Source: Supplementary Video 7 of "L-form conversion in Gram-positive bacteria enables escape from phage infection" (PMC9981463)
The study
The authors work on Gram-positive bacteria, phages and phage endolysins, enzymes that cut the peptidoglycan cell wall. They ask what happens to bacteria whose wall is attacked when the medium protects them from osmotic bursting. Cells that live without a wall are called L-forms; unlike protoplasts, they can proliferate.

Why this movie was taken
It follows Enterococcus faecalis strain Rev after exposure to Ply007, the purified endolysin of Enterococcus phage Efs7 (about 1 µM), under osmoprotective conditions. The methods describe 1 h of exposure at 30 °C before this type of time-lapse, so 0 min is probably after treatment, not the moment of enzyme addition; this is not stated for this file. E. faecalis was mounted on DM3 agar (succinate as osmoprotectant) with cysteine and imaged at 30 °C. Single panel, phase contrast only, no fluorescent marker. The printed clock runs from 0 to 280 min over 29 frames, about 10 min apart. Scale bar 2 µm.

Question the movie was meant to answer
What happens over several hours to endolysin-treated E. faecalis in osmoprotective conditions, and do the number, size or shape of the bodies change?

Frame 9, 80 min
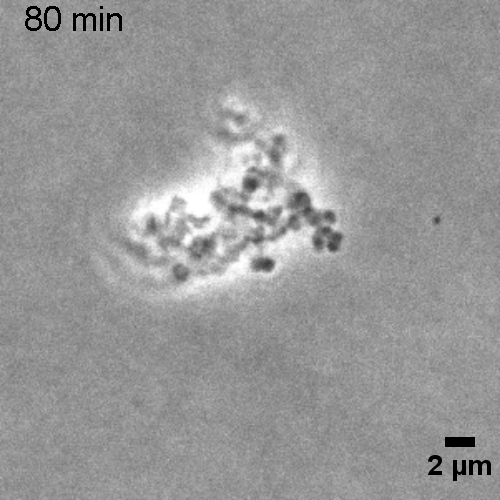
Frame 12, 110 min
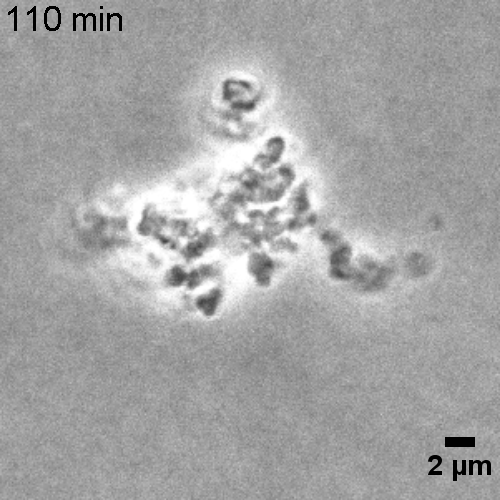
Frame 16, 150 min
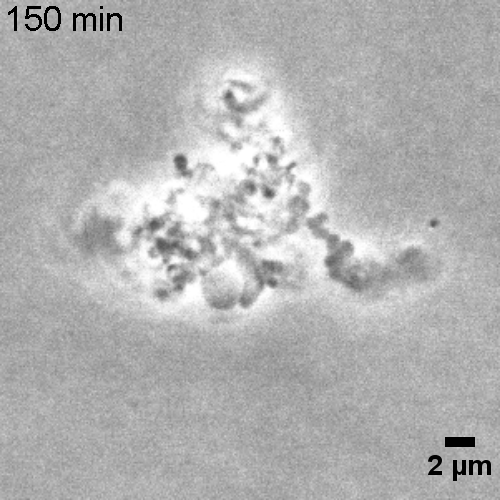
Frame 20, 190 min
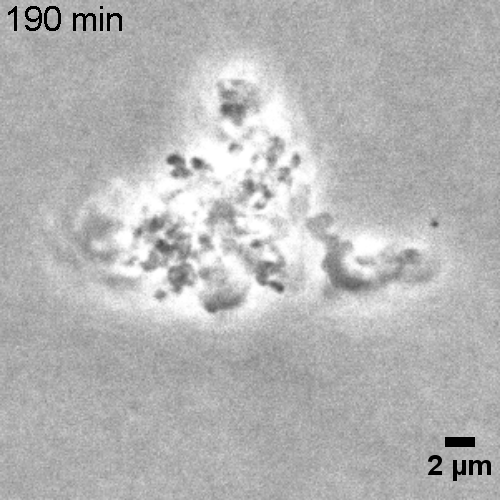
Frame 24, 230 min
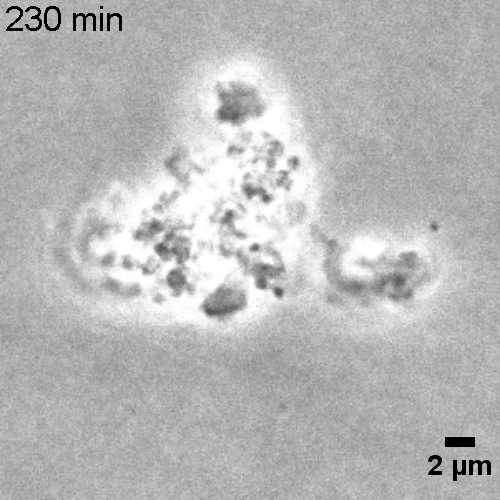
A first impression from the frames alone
Possible repeated swell, vent and reseal cycles of one wall-deficient body. Seen: a smooth pale sphere about 2.8 µm wide (130-150 min) is replaced by a smaller, darker body (160-170 min). A pale dome then reappears over a dense crescent (180-220 min) and is lost again at 220-230 min, leaving a dense body. The notes treat these as separate losses. Read together, they could be one compartment that twice swells and then collapses to a denser state without leaving only a ghost. Established: osmotically stressed lipid vesicles can cycle through swelling, transient pore opening and resealing. Inference: if a wall-deficient enterococcus did this, it could shed osmotic load and survive, so loss of a pale sphere would not mean death. Only two cycles are seen, and neighbours could have replaced the sphere.

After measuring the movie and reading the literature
Pale bubble vanishes; dense body beside it stays
At the edge of one clump of wall-less Enterococcus faecalis, a pale bubble vanished twice; the second time the dense body next to it stayed, became rounder and drew back slightly at one edge, and the first time the bodies could not be matched, so repeated swelling, venting and resealing of one cell is not shown.

The question is whether one wall-deficient enterococcus twice swelled, vented and resealed. The decisive tests (one continuous membrane, loss of content, resealing) cannot be run: this is phase contrast, 10 min apart, at one site. Of two pale-body losses, none shows a traceable vent and reseal.

The bodies are there. A smooth pale sphere, 2.7-2.9 µm wide, sits at the lower edge at 130-140 min and is still visible at 150. A smaller, darker body follows at 160-170, then a dense crescent under a pale dome, and the dome is lost between 220 and 230 min. Refocusing does not explain either loss, because a fixed speck keeps its contrast. Frame 12 (110 min), however, is a focus or display change, so the first 'swell' has no reliable start.

At 150-160 min identity fails. A second dark body touches the sphere and then disappears, and two stacked arcs replace one outline. The lower edge rises, but the right neighbours rise as well.

At 220-230 min one dense body can be followed. It rounds up, with nearly the same area at a generous threshold (5.10 to 4.98 µm2) and more area at a strict one (3.18 to 3.57 µm2). Brightening extends 11 µm up through the clump, far beyond the dome. This fits loss of a pale neighbour or enclosing compartment that had flattened the dense body.

One result goes against that. The right and lower edge of the dense body pulled back by 0.13-0.37 µm on 7 of 7 rays, after moving out for 50 min, and then crept out again, while neighbours hardly moved. So dome and crescent may be mechanically coupled, or may be one vacuolated cell that contracted once. I cannot separate these without a membrane marker. Small rings within the dome fit internal vesicles.

The closest published result is that E. faecalis L-forms carry internal, often phase-dense vesicles, and that intact vesicles survive mother-cell collapse in Listeria. E. faecalis protoplasts also grow large vacuoles. What remains is a single unmarked example after endolysin. Synthetic vesicles cycle in roughly tens of seconds, so this sampling could not count such cycles. Video 6 lasts 14 min and is a weak control.

The paper shows this movie as L-form proliferation, and Fig. 3k skips both transitions; Fig. 4, Fig. 6 and Supplementary Fig. 2 do not address them. Repeated venting is not supported. One contraction of a coupled compartment is possible but unproven.

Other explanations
1) One body, two swell-vent-reseal cycles (first reader): about 6%. For: same place, pale then dense twice; no refocus; edge moves out over 170-220, retracts at 230, creeps out again by 280. Against: identity breaks at 150-160, dense area nearly conserved at 230, clearing extends far beyond the body. Lipid vesicles cycle in roughly tens of seconds with pores lasting no more than about 1 s, so 10 min frames could not resolve it.
2) Single cell with a large vacuole (dome) and a cytoplasm cap (crescent) that loses the vacuole once at 220-230: about 25%. For: side wall continuous with the crescent at 220, one-sided contraction, known vacuoles. Against: cleared strip runs well above the dome.
3) Rearrangement or rotation of the crowded heap: about 17%. For: widespread change at 220-230, rounding and left shift of the body. Against: immediate neighbours moved 1 px or less.
4) Focus or display artefact for the losses: about 2% (speck steady), though likely at 110 min.
For the first event only: one partial deflation of the same body, about 20%. For: lower edge 11 to 7.5 px. Against: right neighbours rose 2.6 px too, extra body at 150, double arc at 160.

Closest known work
Nearest: PMC3368840 (opened): Listeria and Enterococcus L-forms, including E. faecalis, hold internal vesicles, often phase-dense in Enterococcus; Listeria mother-cell collapse releases intact vesicles. Same: pale compartment lost, dense body persists. Left as new: only one unmarked E. faecalis time-lapse example after endolysin, with enclosure not shown.
PMC7264237 (opened): large vacuoles in enlarging E. faecalis protoplasts; a vacuole survives collapse of a Lelliottia protoplast. Differs: penicillin broth, much larger cells, microinjection.
PMC7590531 (opened, a check, abstract passages only): vacuole growth in E. faecalis protoplasts.
PMC4197780 (opened): swell-burst cycles of synthetic vesicles, roughly tens of seconds per cycle.
PMC5123018 (opened): Listeria L-form internal and external vesicles; no cyclic venting in passages read.
PMC4834629 (not opened, abstract): explosive lysis yields vesicles in Pseudomonas.

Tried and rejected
Refocus as cause of both losses: rejected, speck steady. First speck windows missed the speck for part or all of the movie, and a check's µm2 used a wrong 36 px bar; both replaced. My earlier reading that the dense body was untouched at 220-230 was narrowed after the edge test found one-sided retraction. Some rays in that test jump between two edges (for example 105 degrees, 20.5 to 23.5), and above the horizontal the edge is not reliable, so the whole dome could not be measured. Video 6 tracking: 11 of 12 tracks of at least 25 sampled frames never dropped below 0.94 of area over 8 in-focus sampled frames; 1 small fragment dropped to 0.69 and did not regain. Several tracks are repeats of the same body after refocus, so 12 tracks is not 12 cells. The same tracker on hypotonic Video 5 finds larger drops, some with apparent regain (ratio up to 1.99 after a 0.59 drop) on faint debris, so this control is weak. Video 2: pale bodies remodel, no clear collapse-regrow, other species. Videos 5, 3, 4b: lysis or stable swelling in frames viewed.

